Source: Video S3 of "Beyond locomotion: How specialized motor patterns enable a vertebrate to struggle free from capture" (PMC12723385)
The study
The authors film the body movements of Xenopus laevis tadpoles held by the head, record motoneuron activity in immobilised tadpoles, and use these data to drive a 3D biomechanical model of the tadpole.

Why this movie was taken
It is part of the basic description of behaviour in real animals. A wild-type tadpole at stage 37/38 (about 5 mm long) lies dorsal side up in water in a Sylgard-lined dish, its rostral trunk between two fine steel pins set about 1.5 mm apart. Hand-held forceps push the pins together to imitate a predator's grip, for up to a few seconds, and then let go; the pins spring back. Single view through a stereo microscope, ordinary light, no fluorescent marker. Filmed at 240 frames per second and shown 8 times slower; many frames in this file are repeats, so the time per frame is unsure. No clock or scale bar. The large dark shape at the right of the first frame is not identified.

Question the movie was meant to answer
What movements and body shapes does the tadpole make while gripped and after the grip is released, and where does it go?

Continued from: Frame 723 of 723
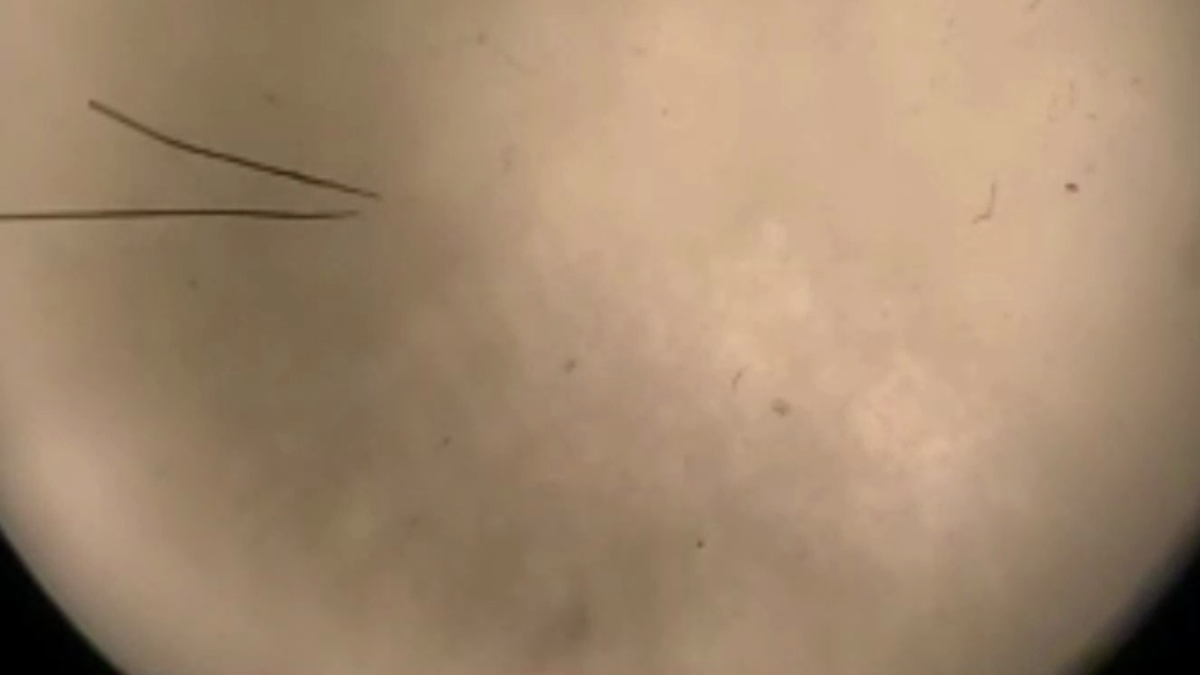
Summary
The tadpole bends its trunk and tail with segmented myotomes on each side of a stiff notochord. In earlier work, skin sensory neurons excite hindbrain and spinal circuits in which crossed inhibition makes the two sides alternate. Times are frame numbers, because repeated frames make real durations unsure.

The tadpole begins nearly straight and still (frame 1). From about frame 19 it makes one held flexion, and from about frame 50 it struggles in the grip, with bends running from tail to head and a cycle of about 34 frames. The grip opens between about frames 243 and 260, and the next bend closes into a ring (frame 277). The animal is clear of the pins by frame 313, but still coils, reopens, rolls and turns through about frame 630, drifting slowly away. The first free coils still look tail-led; from about frame 409 the bends clearly run from head to tail. From about frame 635 shallow, faster waves (about 12 frames per cycle) drive forward swimming, and the animal is out of view by about frame 699. Persistent central excitation probably sustains the coiling, and its waning probably allows swimming.

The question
The movie answers clearly for the sequence of behaviours and partly for their mechanics. While gripped, the tadpole makes large side-to-side bends, with C, hooked and S shapes, that travel from tail to head (frames 93 and 185), which fit struggling. After release it does not swim at once. It coils into rings, C and U shapes, turning and rolling with little net travel (rings at 277, 405, 497 and 613). It then swims head-first away from the pins and out of view (about frames 635–699), gaining roughly half a body length per cycle. If frames are repeated evenly, a struggling cycle lasts nearly three times as long as a swimming cycle. If the swimming is at the 10–25 Hz of earlier work, the struggling is at roughly 4–9 Hz. A single view confuses rolling with side switching, and one animal cannot show how typical this is.

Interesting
1. Strong flexion outlasts the squeeze, until about frame 630. I am confident of the persistence, not its cause. The first ring arrives about one struggling cycle after the previous bend to that side, which favours circuit after-activity over a response to release or early pin contact. Ventral root recordings in immobilised tadpoles, comparing abrupt with gradual release of skin pressure, could separate these.

2. The bending order reverses after release: tail to head in the grip, head to tail in the later free coils, while the bends stay deep. I am confident of the two end states, less so of when the change occurs, because folded views hide frames 340–400. Direction and burst length may thus be set separately, with direction following skin input more closely. Ventral roots recorded at two levels of the body during and after skin stimulation would test this.

3. The free tadpole probably rolls while coiling, since compact shapes alternate with rings and flank views appear. I am moderately sure. Rolling could come from unequal dorsal and ventral myotome activity or passively from body shape and flow. Two-camera filming would confirm it, and the biomechanical model driven by equal dorsal and ventral activation could test the passive explanation.

4. Looser bends do not predict swimming here: loosenings at frames 313 and 589 were each followed by renewed coiling, with a closed ring at frame 613. Measuring curvature and cycle length across many animals, with varied grip duration, would show what does precede the switch.

